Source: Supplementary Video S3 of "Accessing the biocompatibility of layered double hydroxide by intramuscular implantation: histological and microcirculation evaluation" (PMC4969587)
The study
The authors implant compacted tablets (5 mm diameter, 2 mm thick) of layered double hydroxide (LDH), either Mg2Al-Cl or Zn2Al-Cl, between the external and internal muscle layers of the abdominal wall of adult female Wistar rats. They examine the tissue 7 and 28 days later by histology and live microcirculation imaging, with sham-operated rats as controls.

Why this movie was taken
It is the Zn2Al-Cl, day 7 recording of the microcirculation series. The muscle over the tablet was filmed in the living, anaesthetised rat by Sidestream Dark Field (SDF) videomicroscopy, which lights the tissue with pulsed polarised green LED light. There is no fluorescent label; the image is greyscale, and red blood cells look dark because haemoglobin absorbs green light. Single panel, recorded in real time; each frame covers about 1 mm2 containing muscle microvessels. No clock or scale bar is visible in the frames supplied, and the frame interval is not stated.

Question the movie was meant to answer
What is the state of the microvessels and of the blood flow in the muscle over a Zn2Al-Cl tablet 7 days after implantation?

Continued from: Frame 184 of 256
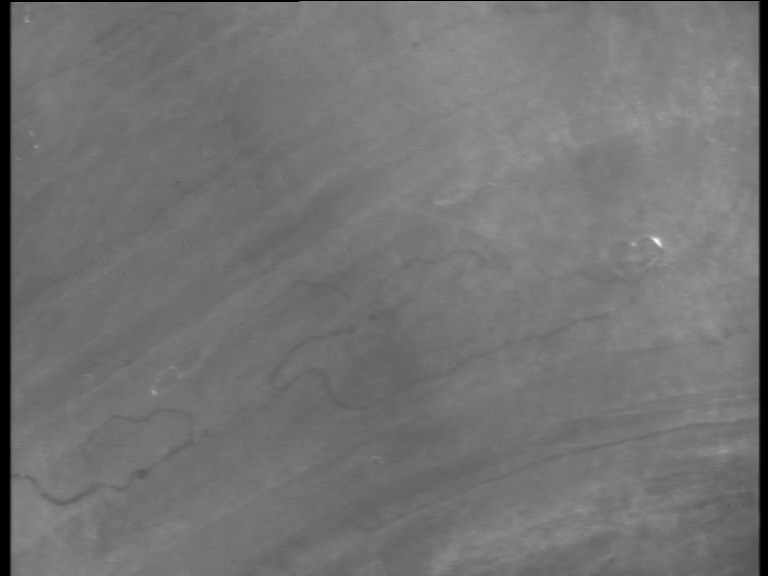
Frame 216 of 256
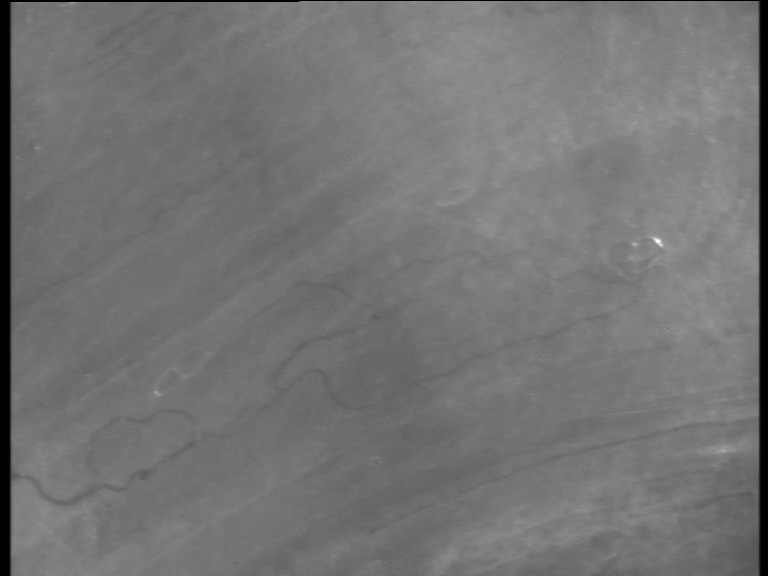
The run of plasma gaps ends in the loop's draining vessel: the last two leave the field at about frames 186 and 195, and an unbroken red-cell column follows. Nothing suggests that flow has stopped, since the last gap kept its speed to the edge, but without gaps the red cells there can no longer be timed. The red-cell supply to this path has simply become continuous again.

The oblique vessel's faint continuation toward the bright ring becomes easier to read in some frames, but it was already present as weak dark points and does not darken steadily, so it is not an advancing red-cell train. It does keep a connection to the vessel beside the ring possible.

The muscle returns to rest within a few frames and then lies nearly still. The loop's outer limb is well traced and the arch runs almost to the small dark point. The swelling stays on its vessel with filled column on both sides. In the straight capillary, faint texture in the column may still drift toward the ring's side, too weakly to time. The winding vessel, in these steady frames, shows no gap to follow. No blood spreads.

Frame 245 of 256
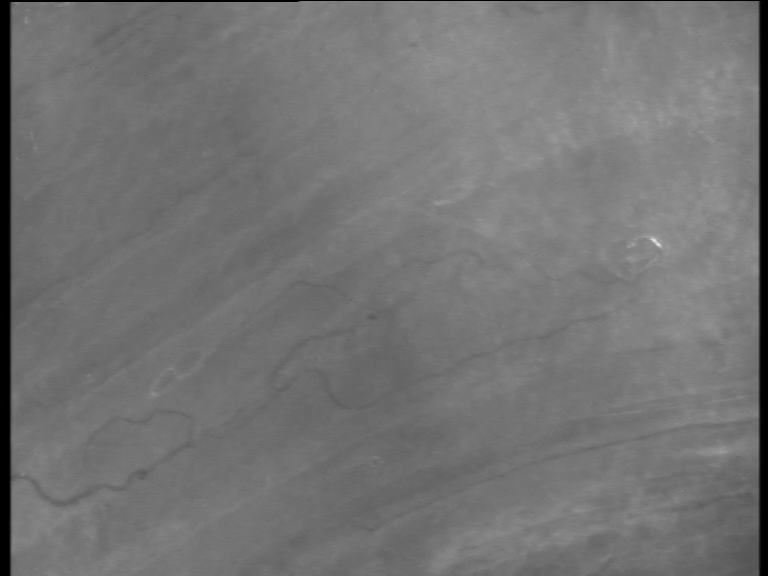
The straight capillary still carries moving red cells, probably more slowly. No clear plasma gap is present, but faint texture along its column drifts toward the bright ring's side at roughly half the speed of the earlier gap, about 0.08 mm per second at 25 frames per second, along its whole visible length. A capillary that slows and recovers without emptying is ordinary in resting muscle, and this vessel slowed once before.

The oblique vessel's faint continuation toward the bright ring comes and goes with no steady advance. Just before the end of the interval the muscle starts another shift through the focal plane: the ring changes form, the vessel beside it and the hooked end of the thin vessel darken, and the arch pales. The loop's outer limb and the swelling lose contrast but keep their positions. The vessel carrying them stays filled, so neither closure nor dispersal of a plug is indicated.

No new gap enters the loop. The winding vessel, arch and oblique vessel have shown none so far, so their perfusion remains unresolved. I see no spreading blood.

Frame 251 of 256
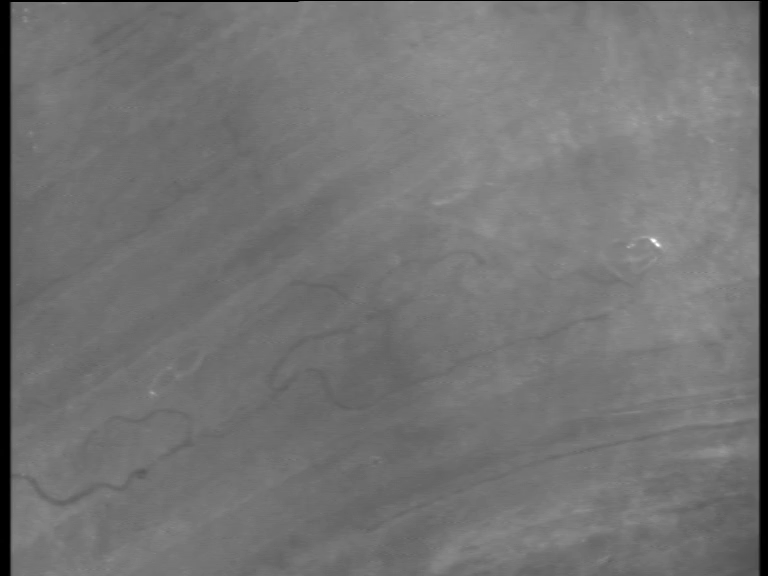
The muscle makes another breath-like shift through the focal plane, reaching its far point at about frame 250 and starting back in the last frame, without a convincing change in perfusion. It comes about 68 frames after the previous one. At that last step the pale folded structure collapses from an outline to a broken line, the ring's highlight splits into points, and the winding and oblique vessels soften. The arch's far limb darkens toward the junction with the winding vessel, and the small dark point there merges into a short, blurred segment. This again supports a link between the arch and the winding vessel, though crossing at different depths remains possible.

A diffuse dark band below that junction becomes more defined. A similar band showed at the far point of the previous shift, so it is not new bleeding or recruitment; a deeper vessel that comes nearer to focus with each breath is likelier.

The swelling looks more hooked, with a paler column just beyond it. No travelling gap passes here, so this is depth, and it fits a bending vessel. The straight capillary stays filled. The winding vessel's flow remains unresolved.

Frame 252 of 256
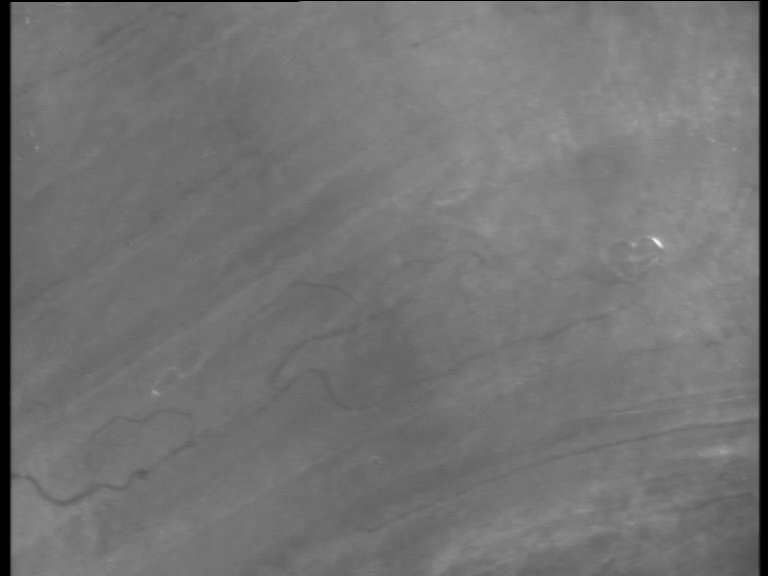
The muscle continues back toward its resting depth, so its superficial microvessels regain definition with no convincing change in perfusion. In a single frame, the winding and oblique vessels sharpen, the small dark point separates again from the blurred segment at the junction, and the pale folded structure, which holds no visible red cells, recovers a more continuous line. Even at the speed measured in the loop, red cells could not refill so many separate stretches in one frame.

The vessel beside the bright ring now curves farther beneath it, and the oblique vessel's faint continuation toward it returns. This keeps a connection possible, but the ring changes form too, so it does not show advancing red cells.

The diffuse band below the junction loses its edges and becomes a broad shadow, as a deeper vessel would when the tissue moves away from its depth. The swelling stays fixed on its filled vessel, and neither that vessel nor the straight capillary shows a new travelling gap. The winding vessel's flow remains unresolved.

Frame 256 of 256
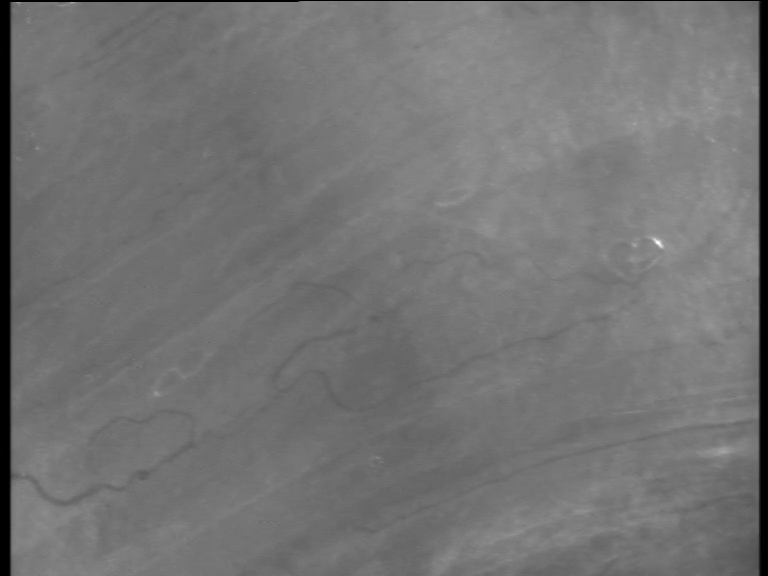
The muscle settles back to its resting depth as the recording ends, with no convincing change in perfusion. The vessel between the swelling and the loop becomes a continuous red-cell column and the swelling turns compact and dark again, while the thin vessel above the winding one loses its stretch toward the junction. Such opposite changes across separate vessels fit depth better than red-cell redistribution. No plasma gap travels in these last frames.

Overall, microvessels over the Zn2Al-Cl tablet at day 7 keep their paths and contain red cells, with no visible spreading haemorrhage or abrupt constriction. Flow is shown in two separate paths. The straight capillary carried a plasma gap across the field, slowing once and recovering. The loop, its junction and the wider vessel with the swelling carried four gaps in one direction, so the swelling is not a blockage. The winding vessel, arch and oblique vessel held red cells throughout, but no gap or moving texture could be followed in them, so neither flow nor stasis is established there. The tortuosity may reflect healing, but this movie alone cannot attribute it to the implant.

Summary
The abdominal muscle over the tablet is supplied by microvessels that show only where haemoglobin-rich red cells fill them; walls, plasma and empty capillaries stay invisible. From frame 1 to 256 (about 10 seconds at 25 frames per second), a straight capillary follows the fibres while a winding vessel, an arch and a loop cross the muscle, keeping their paths.

Blood flows in two separate paths. In the straight capillary, a plasma gap between two red-cell trains crosses the field from about frame 38 to 147, at roughly 0.14 mm per second (taking the frame as 1 mm2). It slows to about half that speed around frames 66 to 82, then recovers. Faint texture drifts the same way later, again more slowly around frames 212 to 241.

In the loop, four plasma gaps enter the outer limb from about frame 122, reach the junction at about frames 132, 152, 163 and 173, and run out past the swelling by about frame 195. They travel at about 0.6 mm per second in the narrow loop and 0.3 mm per second in the wider vessel, which suggests drainage toward a venule.

The muscle also makes five short excursions, peaking near frames 36, 81, 145, 182 and 250. Many vessels appear and fade then, together with bloodless structures, so this is movement through the focal plane, probably slow breathing. The intervals of 1.5 to 2.7 seconds are far too long for a rat's heartbeat. Neither recruitment nor closure is established.

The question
The movie largely answers this. At day 7, microvessels over the Zn2Al-Cl tablet contain red cells and keep their paths, with no visible spreading haemorrhage or abrupt constriction. Flow continues past the implant in the straight capillary (frames 38 to 147) and in the loop and its draining vessel (frames 122 to 195). In the winding vessel, arch and oblique vessel neither flow nor stasis is shown, because no gap or texture could be followed. Plasma leakage, wall damage and sticking leukocytes cannot be excluded. This agrees, for the vessels that can be tested, with the authors' statement that flow is continuous without obstruction or bleeding.

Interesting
The winding vessel and loop depart from the fibre direction. Curled and winding capillaries also appear in the authors' sham recording at day 7, so tortuosity alone is not evidence of a response to the tablet; normal connective-tissue vessels or slack muscle could explain it as well as angiogenic remodelling. Imaging the same site over time, with endothelial and proliferation staining, would separate them.

The loop's blood moves about twice as fast as that in the wider vessel it enters, and the wider vessel has roughly twice the apparent cross-section, so the loop probably supplies most of its flow. The outer limb cannot be driven round a closed ring by pressure alone, so it is probably fed from below; I am moderately confident. Three-dimensional imaging with a plasma tracer would show the feeding vessel.

The dark swelling pales as each gap passes (near frames 138, 158, 170 and 180) and darkens between them. It is therefore perfused and not a lodged plug; a bend or overlap in depth is likeliest, and a small dilation remains possible.

Fewer fibre-parallel capillaries are visible here than in the sham recordings. They could be empty of red cells, lost, or hidden beneath fascia or out of focus; one field per condition cannot decide. Counting capillaries per fibre in sections, and comparing plasma-labelled vessels with labelled red cells through depth, would distinguish these.

